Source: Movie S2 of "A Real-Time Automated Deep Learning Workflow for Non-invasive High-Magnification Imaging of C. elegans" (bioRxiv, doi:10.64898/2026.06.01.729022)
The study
The authors build an automated microscope workflow to image unrestrained adult C. elegans, housed singly in chambers of a PDMS microfluidic chip. It combines deep-learning head detection, worm segmentation, a motorized stage and z-drive, and image-based autofocus.

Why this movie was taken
It illustrates the autofocus routine during tracking, with the 10× objective. A hardware system sets a starting focal plane; the z-drive then samples planes above and below it, and software segments the worm and computes image sharpness within the worm region. Single panel, greyscale; the paper says tracking uses transmitted brightfield light, without fluorescence. Strain, worm age and treatment are not stated for this movie. The round objects are chip micropillars, 200 µm in diameter; each chamber is 3800 × 1700 µm. Coloured text added to the frames labels the state of the routine. No scale bar or clock is visible in the frames supplied; the frame interval, playback speed and z-step used here are not stated.

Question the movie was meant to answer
How does the image of the worm and chamber change while the autofocus routine runs, and does the routine find a suitable focal plane for the worm?

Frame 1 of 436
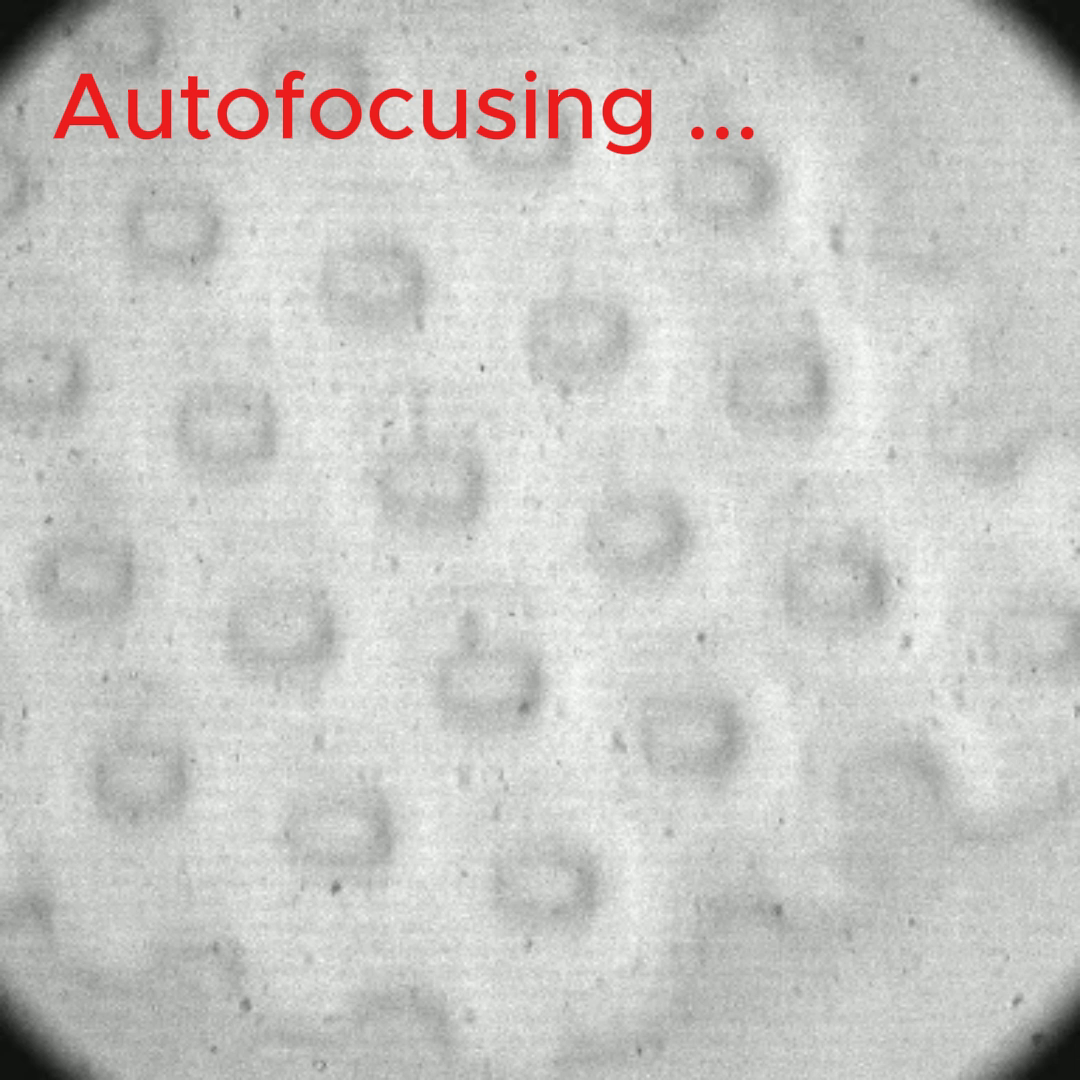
The system is a single adult C. elegans, housed unrestrained in a PDMS chamber studded with micropillars. An adult is roughly 1 mm long, about five pillar widths here, and only some tens of micrometres thick. It normally moves by alternately contracting dorsal and ventral body-wall muscles, sending bends along the body, and in pillar arrays worms can push against the posts for thrust. Its tissues are nearly transparent, so brightfield contrast comes from refraction and scattering at the cuticle, gut granules, pharynx and any eggs. That contrast is strong only near the focal plane, which is why sharpness measured within the worm's outline can guide the z-drive. The experiment is about to test whether stepping through planes recovers the animal while it remains free to move.

At present the routine is labelled as running, and the focal plane is well away from the chamber's features: the pillars appear as broad, soft rings. No worm can be identified with confidence, and no head, gut or body outline is resolved. The animal may be present but defocused, since a transparent body would lose most of its contrast here. Its posture, movement and health therefore cannot be judged yet.

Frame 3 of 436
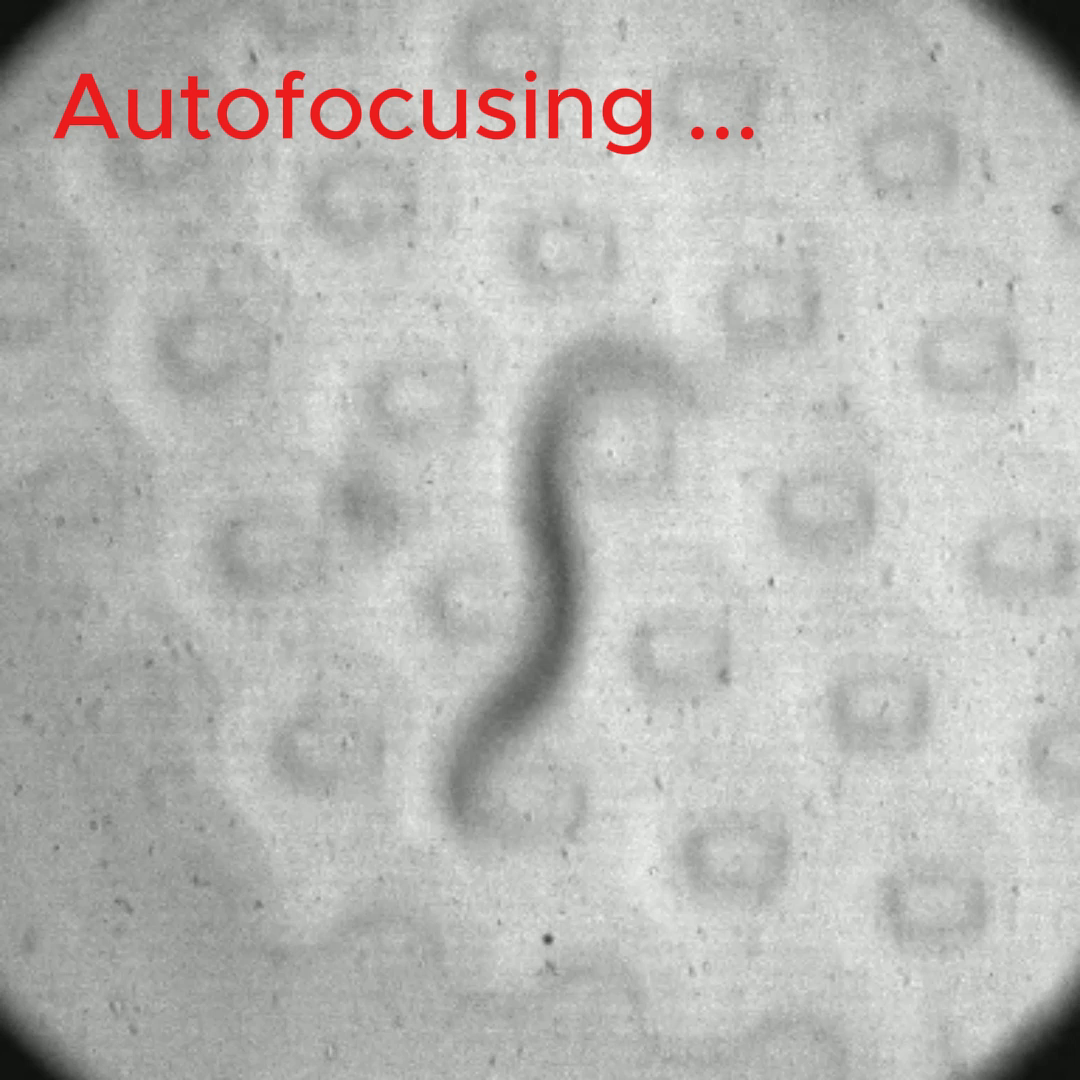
The worm is now in view as a single bent body about six pillar widths long, roughly 1.2 mm, which fits a full-grown adult. It holds an S-shaped posture, with one end hooked around a pillar and the other resting beside a second one. Alternating bends like these are what opposing dorsal and ventral muscle contractions produce, and the posts probably help shape them, but one pose cannot show whether the animal is crawling.

The pillars and chamber edge have shifted, so the viewed region changed; the worm did not swim this far. The pillars remain about as blurred as before, yet the worm stands out strongly. This corrects my earlier suggestion that defocus might hide it: it was probably outside the field. The midbody is darkest, probably because granule-rich intestine, and perhaps eggs, scatter and absorb light there, while the thinner ends fade. Without pharynx or cuticle detail, head and tail cannot be assigned, and the focal plane is still unsuitable.

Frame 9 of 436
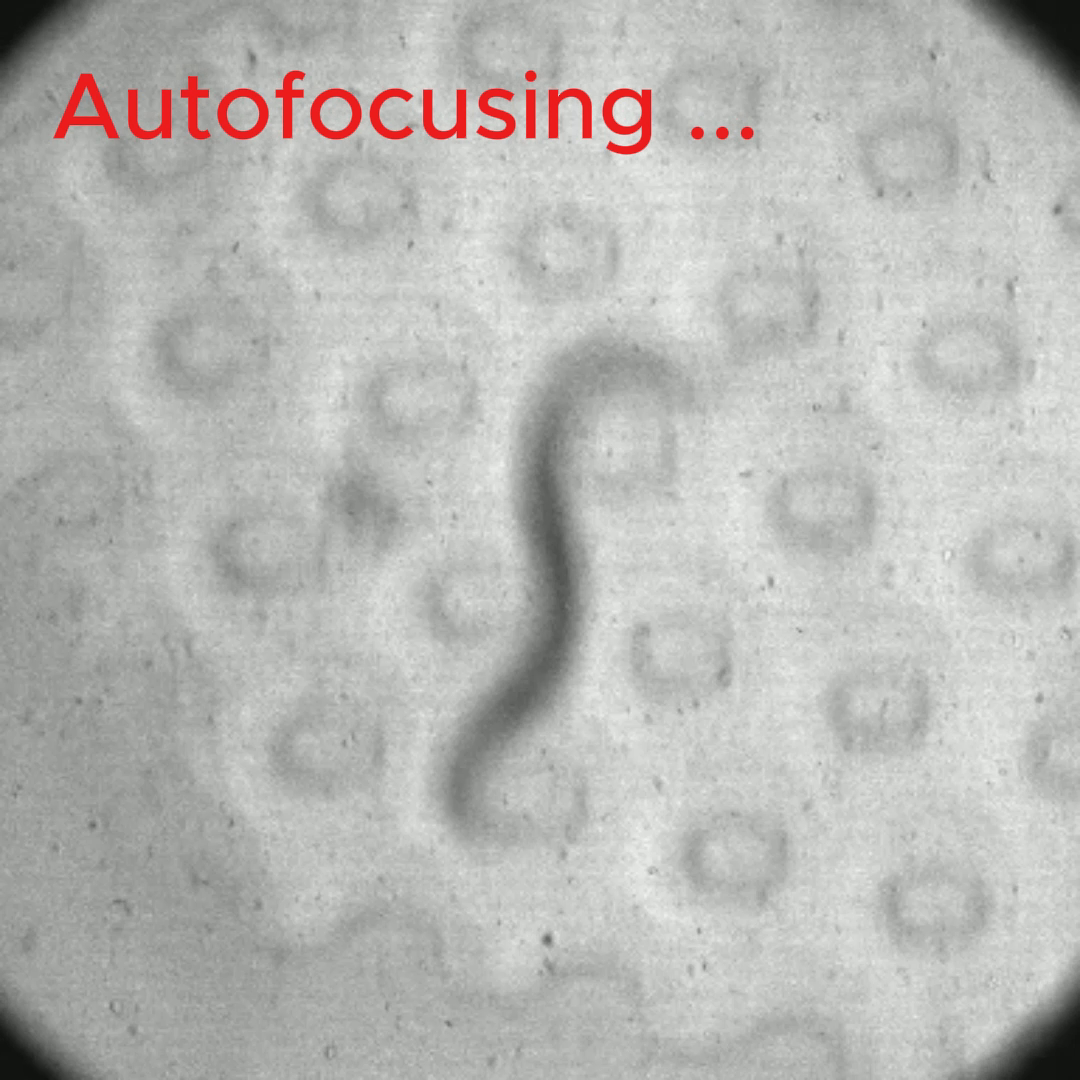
The worm holds the same S-shaped posture, still hooked around one pillar with its other end beside the second. Because the pillars also stay in place, the stage was essentially still and the animal made no resolvable crawl or bend. The frame interval is unknown, so this may be a true pause or simply too little time for a body wave to travel, and it does not show that the worm is quiescent or trapped.

The midbody's shadow keeps the same breadth and darkness, so the focal plane has hardly moved relative to the animal. Only the faint hooked end looks slightly fuller, which thin, transparent tissue at the limit of contrast could show without any movement. The cuticle, pharynx and gut remain unresolved, so no suitable plane has been reached. The steady pose does help the routine, since sharpness differences between planes would then reflect focus more than movement.

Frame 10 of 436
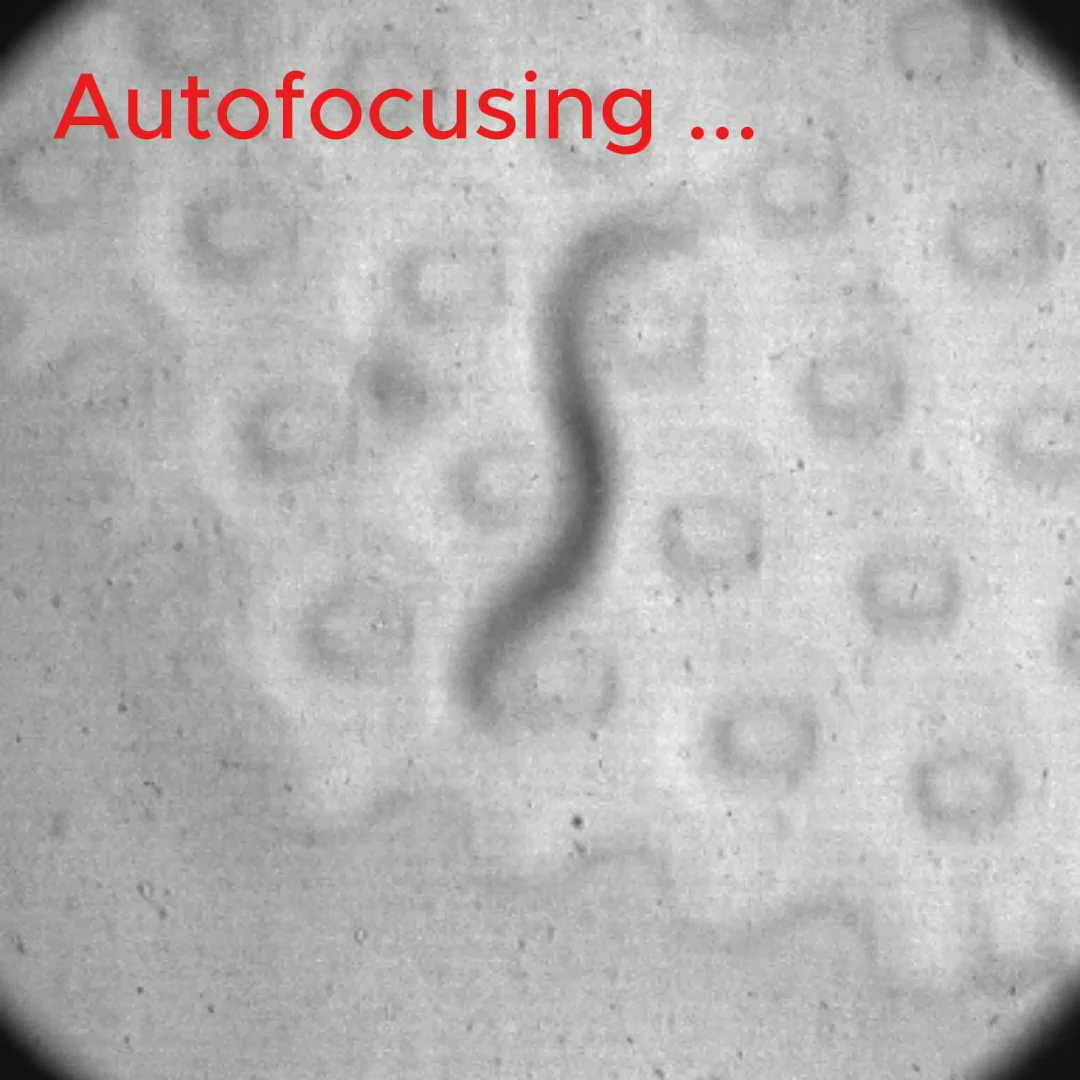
The worm is moving actively: it has uncurled its hooked end from around the pillar. That end used to curve down the post's far side, and it now swings outward and lies above it, its tip displaced by roughly half a pillar width or more (about 100–150 µm) relative to the posts. Body-wall muscle on the outer side of the bend probably shortened as the opposite side relaxed. The other end has also shifted slightly beside its pillar, while the midbody bend stays almost in place, so this is a local change of posture, with no clear crawling.

The pillars and chamber edge moved together, so most of the worm's apparent travel is the stage's. An end swinging while the midbody holds still would suit a searching head, but a tail could also do this, and no pharynx is visible to decide. The pillars and body edges remain blurred, so the focal plane is still unsuitable. The animal's movement now adds to the sharpness comparison's difficulty.

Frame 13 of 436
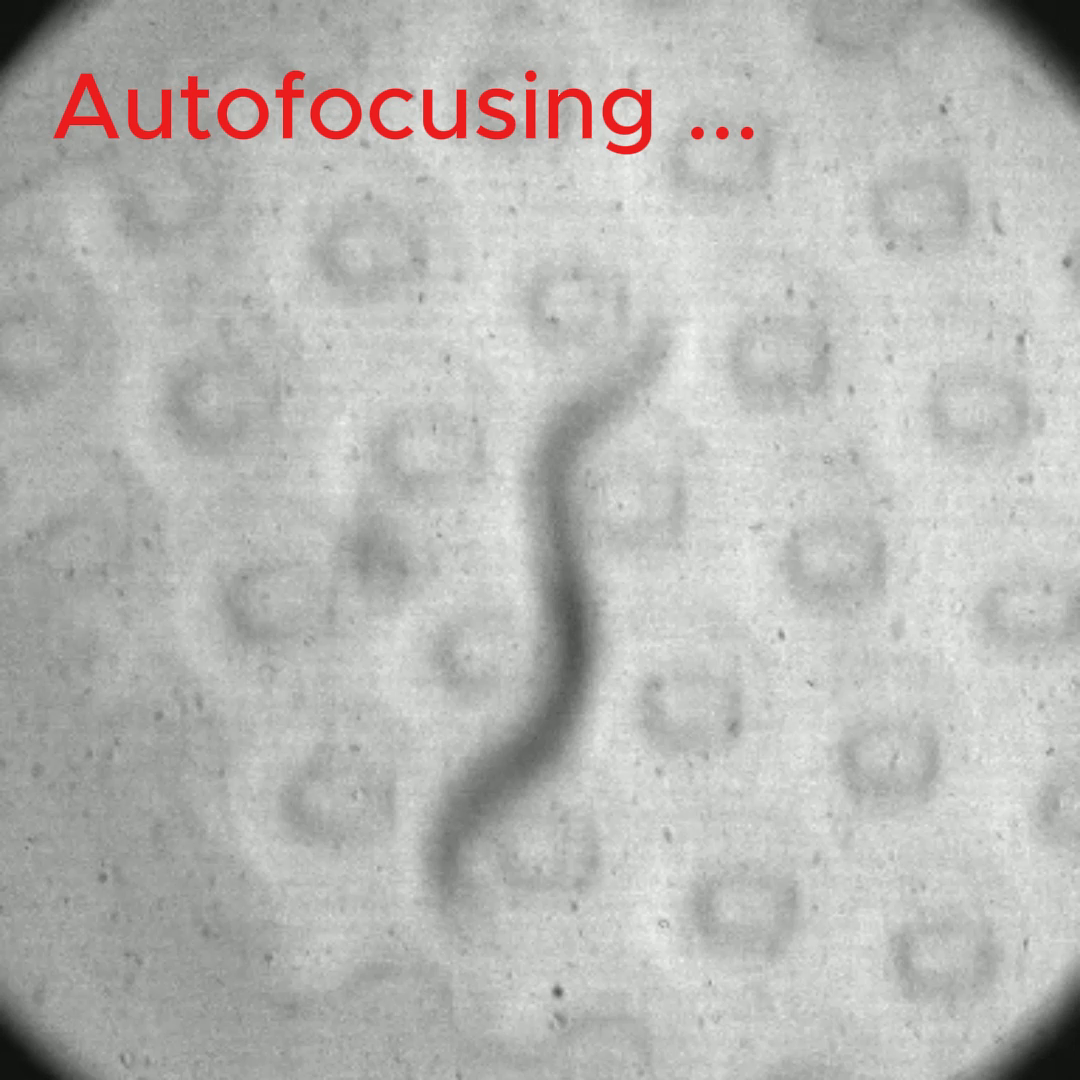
The worm is opening its posture further: the end that had uncurled from the pillar now swings away from that post and points into the gap between the next two pillars, its tip about half a pillar width (roughly 120 µm) farther along. The opposite end has also slid slightly outward past its post, while the midbody bend keeps its place among the pillars. Tip-to-tip distance has grown by roughly 15%, which reflects shallower bends, not a longer animal. Muscle on the inside of the end bends has probably relaxed while the opposing side shortened. Since the two ends moved apart, this is extension without clear forward or backward crawling.

Continued movement in the same direction strengthens the case for a probing head at the uncurled end, though a tail remains possible. The pillars' large displacement is again the stage's. Gut, pharynx and cuticle stay unresolved and the posts equally soft, so no suitable plane has been found.

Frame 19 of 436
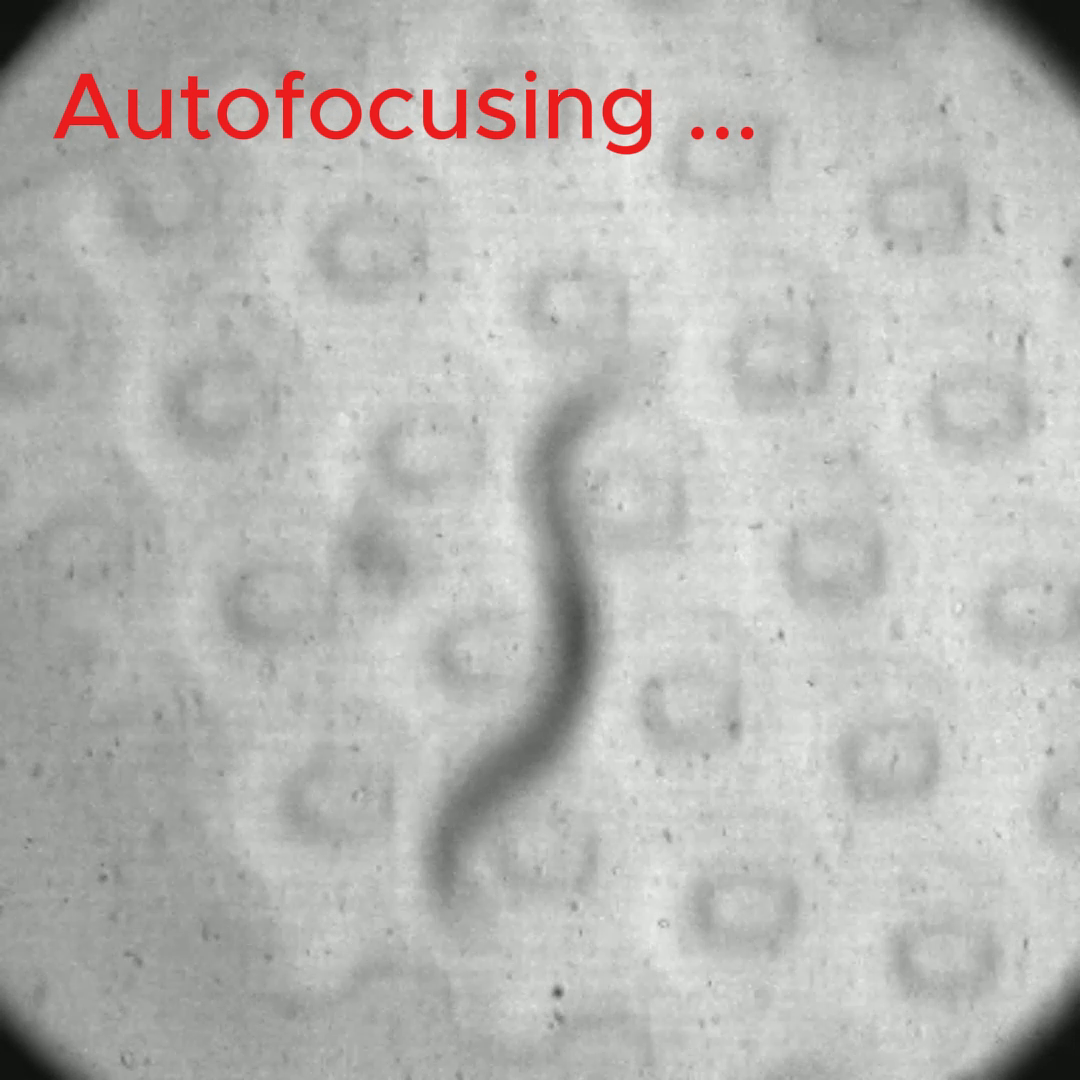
The worm is holding its pose: its swinging end no longer sweeps outward, the midbody keeps its bend between the same posts, and the opposite end stays beside its pillar. With the posts also fixed, neither crawling nor a travelling body wave is resolved. Body-wall muscle is probably holding the bends with little net change in length, although the unknown frame interval means this could be only a brief moment between movements.

The uncurled end fades progressively, but a faint trace remains along its earlier course, so it is probably losing contrast rather than withdrawing. The midbody keeps its breadth and darkness and the post rings are unchanged, which argues against a general step away from focus. The thin, transparent end is more probably tilting out of plane, while the denser, probably gut-filled midbody is unaffected. Head and tail remain undecided, and no better plane has been reached.

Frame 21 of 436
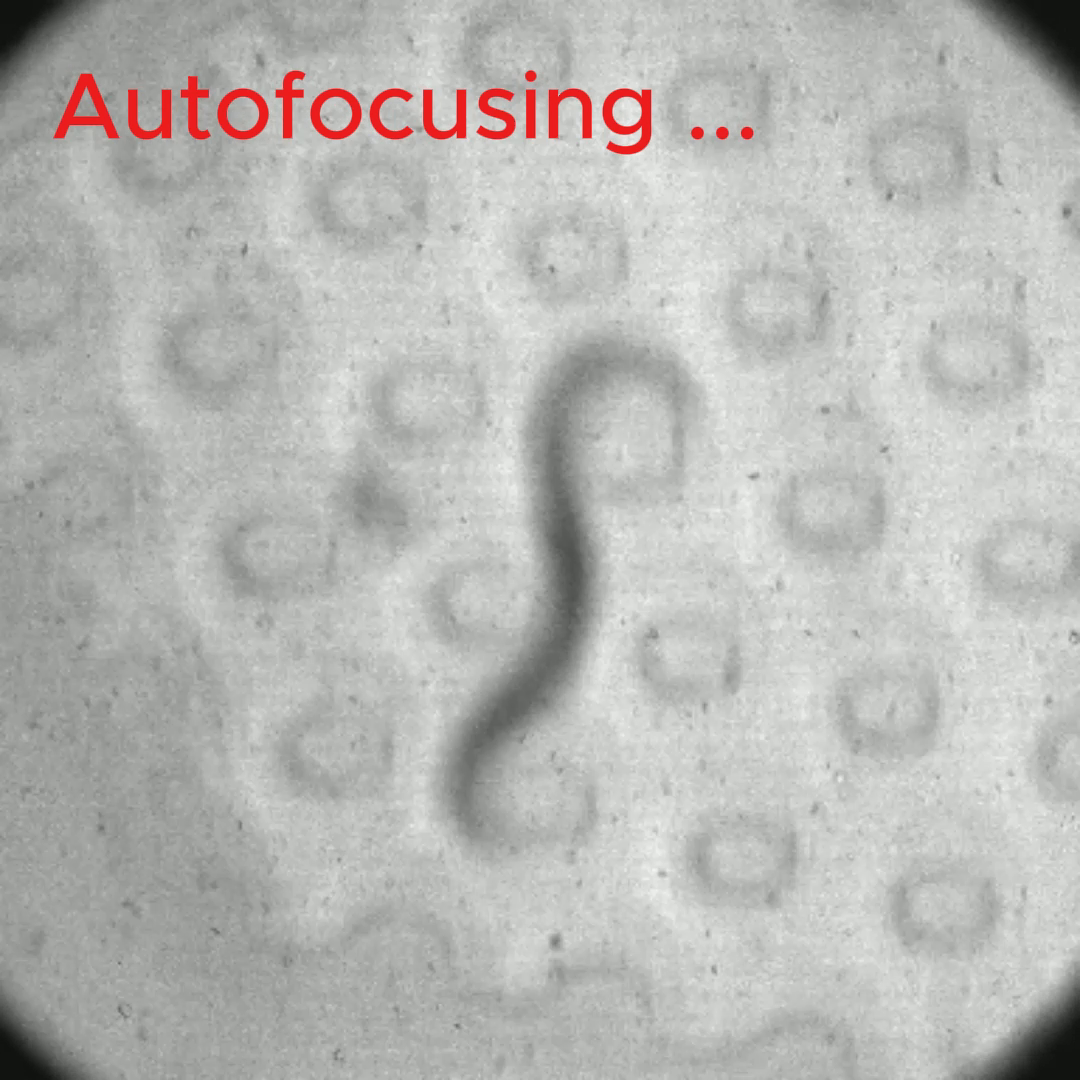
The worm has curled both ends inward, reversing its earlier extension. The end that pointed into the gap between posts now arches over its pillar and down the far side, its faint tip roughly a pillar width (about 200 µm) from where it was. The opposite end has tucked under the second pillar. Both end bends are concave toward the same side of the body, so muscle on that side has probably shortened at each end while the facing muscle relaxed. The midbody curve keeps its place among the posts, so the animal deepened its bends without clear crawling; the pillars' common shift is the stage's.

The hook resembles the opening pose, suggesting a swing out and back. Because both ends moved, this weakens the case for calling the swinging end the head. That end has regained contrast and the post rings look slightly clearer, perhaps from a nearer plane, but no internal anatomy resolves, so focus is still unsuitable.

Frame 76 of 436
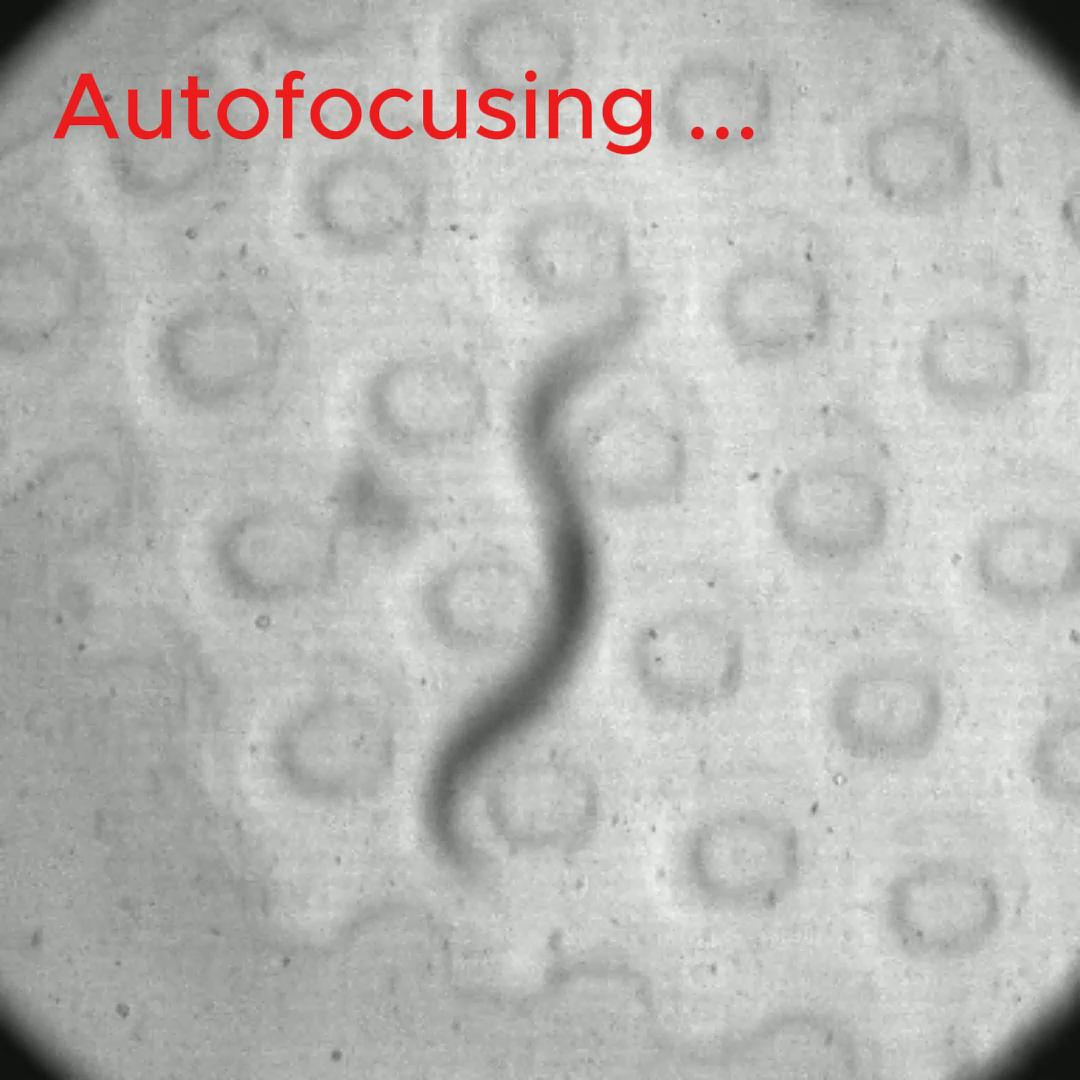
The worm repeatedly swings its hooked end and then begins to slide lengthwise between the same posts. With the pillars fixed, this is the animal's own motion: the end partly lifts off its pillar, dips back over it, rises again, then swings right out toward the neighbouring post, its tip ending more than a pillar width (over 200 µm) from the hook. That last swing is the largest. Muscle on the inside of the bend probably relaxed as the opposite side shortened. During this swing the other end emerges from beneath its pillar and the dark midbody shifts the same way, by roughly 40–60 µm, so the posture opens and the whole body also moves a little away from the swinging end.

Back-and-forth sweeping of one end resembles the foraging head movements known in C. elegans, which partly restores the case for a head there, though no pharynx confirms it. The body edges and post rings look only slightly crisper, consistent with a modest focal change. Internal anatomy remains unresolved, so the routine has not yet reached a suitable plane.

